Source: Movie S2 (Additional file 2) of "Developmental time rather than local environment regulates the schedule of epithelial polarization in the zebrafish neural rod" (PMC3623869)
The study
The authors move cells between zebrafish embryos of the same or different ages, or to other sites, and ask what sets when neural cells become polarized and how they divide while the neural tube forms.

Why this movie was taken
It is the same-age (isochronic) control. Cells from a labelled donor were placed at an early stage in the prospective hindbrain of an unlabelled host of the same age. Six transplanted cells on one side of the host hindbrain are followed in live confocal timelapse, transverse view, single panel. Red is H2B-RFP (nuclei and chromosomes); green is Pard3-GFP, a fusion of a cell polarity protein. White dots mark the edges of the neural rod, white arrows the position of the midline; blue arrows are also added by the authors. The caption gives 15 to 18 h post fertilization, one frame every 5 min; this file has only 16 frames, so the true spacing is uncertain. No scale is given.

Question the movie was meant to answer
How do same-age transplanted cells behave in the host neural rod, in position, shape and division, and where is the Pard3-GFP signal?

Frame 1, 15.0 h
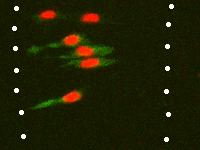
The zebrafish hindbrain is still a solid neural rod here: its progenitors stretch mediolaterally between the basal surface at each outer edge and a midline where the lumen will later open. In other work on this tissue, progenitors divide across the midline and leave one daughter on each side, while Pard3-GFP, an apical polarity scaffold, gathers at the cleavage furrow where the two daughters meet (PMC2791883). Another study found endogenous Pard3 apically only in the late rod, after these divisions (PMC5994761). This same-age graft tests whether moved cells keep that schedule when donor and host clocks agree, giving a baseline for mismatched ages.

At 15 h, the six donor cells have integrated mainly into one half of the rod and are aligned with its mediolateral axis, although two of their nuclei already lie about halfway between the edges. They appear to be in interphase, as their H2B-RFP nuclei are smooth ovals with no condensed plates or paired chromosome sets. Several cells send thin processes toward the basal edge, and two extend thicker processes medially that reach past the halfway point, so they probably interdigitate with cells of the opposite side. Pard3-GFP fills these processes diffusely, without a sharp spot at the midline, so apical polarity is not yet evident. The two dorsal- or ventral-most cells at one end are too faint in Pard3-GFP to judge their shape.

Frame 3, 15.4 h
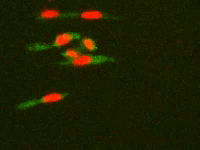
One donor cell has entered and completed chromosome segregation, while its neighbours stay in interphase. By 15.2 h, the middle cell of the central cluster had withdrawn its long medial process and rounded up, with its H2B-RFP chromatin compacted into a metaphase-like plate just on the donor side of the level halfway between the edges. By 15.4 h, two small, compact chromosome sets lie apart, perpendicular to that plate. The spindle was therefore oblique, about 35° off the mediolateral axis, leaving one daughter near the midline and the other closer to the basal edge. Neither has clearly crossed, so this is not yet a cross-midline division. Pard3-GFP remains diffuse around the chromosomes, with no distinct spot between the sisters. In other work Pard3-GFP gathers at the furrow before cytokinesis ends (PMC2791883), so a focus may be too small or brief to show here, or these cells may not yet concentrate it.

The other cells remain bipolar. The isolated cell's nucleus moved basally and both its process tips shifted outward too, so this is probably cell or tissue displacement rather than nuclear migration alone.

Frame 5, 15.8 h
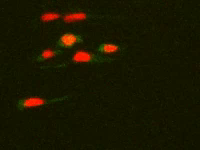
The two sisters of the first division are now separating along the mediolateral axis, turning an oblique segregation into one that spreads daughters across the rod. Their H2B-RFP nuclei lie more than three times farther apart than at 15.4 h. The medial daughter has probably reached or crossed the midline, which is unmarked here, while the basal one moves outward and carries short processes at both ends. Pard3-GFP lies broadly on the medial daughter's sister-facing side, but no focused spot marks an apical interface. The whole image is dimmer, so the weaker GFP need not mean Pard3 loss.

The upper central cell has shortened its processes and its nucleus has become round and mottled, probably because it is preparing for mitosis, though its chromosomes have not formed a plate.

The isolated cell's nucleus has moved basally until it lies close to the basal edge, while both cell tips stayed roughly in place, so nuclear migration explains this shift better than cell or tissue displacement. The medial nucleus of the uppermost pair has also moved basally, toward its neighbour, by about a tenth of the rod's width.

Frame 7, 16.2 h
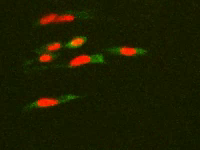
A second donor cell has divided, again spreading its daughters mainly along the mediolateral axis. The upper central cell lost its processes and became a sphere with a diffuse Pard3-GFP rim by 16.0 h, confirming the expected mitosis. By 16.2 h it is two oval H2B-RFP nuclei; metaphase and anaphase fell between frames, so spindle orientation is inferred from the daughters. Both appear to remain on the donor side. The medial one has more Pard3-GFP, which could reflect unequal inheritance or imaging depth.

The first division's medial daughter has moved farther away and become bipolar, strengthening the case that it crossed the unmarked midline, while its sister stays basal. The undivided lower central cell now has a broad, blunt medial end filled with Pard3-GFP in place of a thin process, perhaps the start of apical organization or shortening before mitosis. No focused Pard3 spot is visible.

The isolated cell's nucleus has returned medially, and its medial tip advanced too, so nuclear migration alone no longer suffices.

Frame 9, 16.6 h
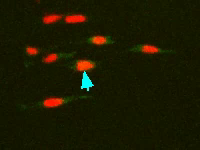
The second division is now scattering its daughters across the rod as the first did, while a third cell prepares to divide. The upper central cell's daughters have nearly tripled their nuclear separation: the medial one moved steadily toward the contralateral side and has just passed the level halfway between the edges marked at 15.0 h, so it has probably reached or crossed the unmarked midline, and its sister moved basally. The first division's medial daughter also went deeper into the opposite half, while its basal sister shows a process extending medially, probably reaching back toward the midline.

The lower central cell, marked by the authors' arrow, exchanged its blunt medial end for a thin process, then lost most of it and became rounder. Its H2B-RFP now overlaps Pard3-GFP, as expected if cytoplasm gathers around the nucleus or the nuclear envelope has broken down, but no plate is visible. Its blunt end at 16.2 h therefore now looks like transient reshaping before mitosis rather than lasting apical organization.

Pard3-GFP is still diffuse, without a midline focus. The isolated cell and uppermost pair remain in interphase, but the uppermost nuclei, which had drawn together until they overlapped at 16.4 h, have parted again, the medial one moving back medially. Nuclei thus travel along the mediolateral axis before mitosis.

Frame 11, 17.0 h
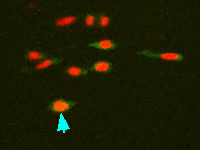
The donor cells are now entering mitosis in quick succession, with spindles aligned mediolaterally. The lower central cell has completed the predicted division: two close H2B-RFP nuclei at 16.8 h are more than twice as far apart by 17.0 h. Its sisters' tapering, Pard3-GFP-bearing ends face each other, which may mark where an apical interface will form, though diffuse signal in thin cytoplasm would look similar and no sharp focus is visible.

The medial cell of the uppermost pair rounded up and reached anaphase or telophase within one further frame, its chromosome sets separating mediolaterally. The isolated cell still had processes on both sides at 16.8 h, then drew in its basal process and most of its medial one within one frame and rounded with its nucleus shifted medially. It is probably entering mitosis, farther out than the others did, although the midline at its level is unmarked.

The first division's contralateral daughter extended its outer process before its nucleus moved into it, leaving a process pointing back toward the midline. This resembles a progenitor rebuilding its basal-to-midline shape on the opposite side.

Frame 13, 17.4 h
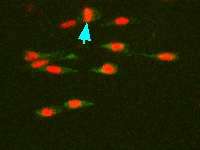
All six donor cells have now divided or are in mitosis, so the same-age graft passes through one roughly shared round of division. The isolated cell rounded up completely and, by 17.4 h, became two daughters separated mostly mediolaterally; with the midline unmarked at their level, it cannot be said which side each occupies. The last undivided cell of the uppermost pair moved medially and, marked by the arrow, now holds an H2B-RFP plate perpendicular to the mediolateral axis, predicting another mediolateral spindle. Its neighbour's daughters have spread apart, one apparently passing it basally.

Daughters on both sides are rebuilding processes that point toward a common central zone, as expected if each half is re-forming an epithelium around a future midline. A donor-side process, extended since 17.0 h, now ends in a brighter Pard3-GFP patch, possibly early apical enrichment or merely a swollen tip. The third division's facing ends have drawn apart, weakening the earlier suggestion of an interface there. Its sisters, nearly equal in Pard3-GFP just after dividing at 16.8 h, now differ about threefold around the nucleus, the medial one brighter. Most of this gap therefore arose after division, as cytoplasm spread into thin processes or the cells changed depth, rather than by unequal inheritance.

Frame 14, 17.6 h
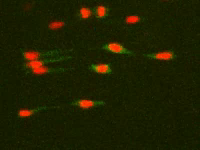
The same-age graft has now completed one roughly shared round of division: six donor cells have become twelve daughters, and none has visibly divided twice. The last cell divided as its plate predicted, leaving two compact H2B-RFP nuclei side by side along the mediolateral axis, probably in or just after telophase. It divided close to the unmarked midline, so its daughters may straddle it.

The isolated cell's daughters more than doubled their separation. The basal one trails a long thin process medially, while its bipolar sister has moved into the central zone and may be crossing. The three clustered donor-side daughters now hold their nuclei basally and send thin processes to a similar medial level, consistent with re-forming an elongated epithelial shape.

The brighter Pard3-GFP patch seen at 17.4 h is gone, so it was probably a transient swelling or passing tip rather than stable apical enrichment. No focused midline Pard3 is visible yet.

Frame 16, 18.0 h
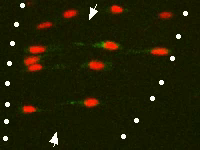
The same-age graft has become bilateral: each of the six donor cells now appears to have one daughter on either side of the midline, which the authors' arrows mark, six nuclei per half. The last sisters to divide confirm that they straddle it, having moved apart on opposite sides by 17.8 h. The isolated cell's medial daughter is also clearly contralateral and has hardly moved since 17.6 h, so it had probably crossed by then. The marked midline is tilted and passes close to where that cell divided, so its division was not off-centre after all.

Pard3-GFP now shows its first plausible midline enrichment. A small patch on the marked midline, detached from the brighter cytoplasm of the second division's contralateral daughter, has persisted since 17.8 h. A fainter-celled neighbour, the isolated cell's contralateral daughter, carries a punctum on its medial process just short of the midline. These probably mark nascent apical ends of sisters meeting there, although swollen process tips could look similar. The timing fits work in which endogenous Pard3 becomes apical only in the late rod, at about 18 somites (PMC5994761). The other processes are too dim to judge, and no lumen can be seen. Matched clocks thus accompany mirror-image division.

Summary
The donor clone becomes bilateral when its cells divide near the midline and place one daughter on each side. Each daughter then rebuilds a basal-to-midline shape. At 15.0 h the six donor cells were interphase, elongated mediolaterally and mainly in one half, with two nuclei near the halfway level and several cells sending processes to both sides. Before dividing, cells withdrew their visible processes and rounded up. They divided singly: the first segregated its chromosomes by 15.4 h on an oblique spindle, then further divisions came by 16.2, 16.8, 17.0, 17.4 and 17.6 h. Sisters separated mainly mediolaterally, and by 17.4 h daughters on both sides were regrowing processes toward a central zone. At 18.0 h each half held six nuclei, and none of the twelve daughters had visibly divided again. Pard3-GFP was mostly diffuse, with possible midline enrichment from 17.8 h. No lumen was visible. The labelled times assume the caption's 3 h span.

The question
The movie answers the question clearly for position and division, but only partly for Pard3-GFP. Same-age cells integrate as elongated progenitors (15.0 h), round up and divide mediolaterally in one staggered round (15.2–17.6 h; the plate at 17.4 h is the clearest), and place one daughter on each side (18.0 h). Daughters re-elongate with processes directed medially (17.4–18.0 h). Pard3-GFP is mainly cytoplasmic, and no focus was seen between sisters at division, where other work reports it (PMC2791883). A patch on the midline (17.8–18.0 h) and a punctum on a medial process (18.0 h) are plausible apical sites, but not a continuous midline signal. This late appearance fits endogenous Pard3 becoming apical only in the late rod (PMC5994761). In that study the rod's mirror symmetry also formed with division blocked, so these crossings need not be its cause. Six cells, without the mismatched-age grafts, cannot show what sets the timing.

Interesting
1. The isolated cell's division was probably not off-centre, as earlier notes suggested. Its daughters at 17.4 h flanked a point almost on the tilted midline marked at 18.0 h, and all six divisions fell within about a tenth of the rod's width of that line, so cells may read a local midline. Confidence is low to moderate, because the midline is unmarked before 18.0 h and tissue may have shifted. A host membrane label would track it and the tissue edges over time.

2. Contralateral daughters move outward at different speeds. The fourth division's went far laterally within about an hour, while the older second division's stayed nearer the midline. The first division's extended its outer process before its nucleus followed. Basal attachment might set this pace. The difference is clear, its cause is a guess; imaging process tips and severing them by laser would test it.

3. In all six pairs, not only the second, the contralateral daughter ended with more Pard3-GFP around its nucleus than its sister, about 1.4- to 3.3-fold when last compared. Sisters caught just after segregation differed little (0.8- to 1.4-fold), so most of the gap grew as they parted. Asymmetric Pard3 inheritance is thought to regulate daughter fate in this tissue (PMC4712025), but spreading of the basal daughter's cytoplasm into thin processes, or depth, fits this course better. A uniform membrane reference and full volumes would test it.

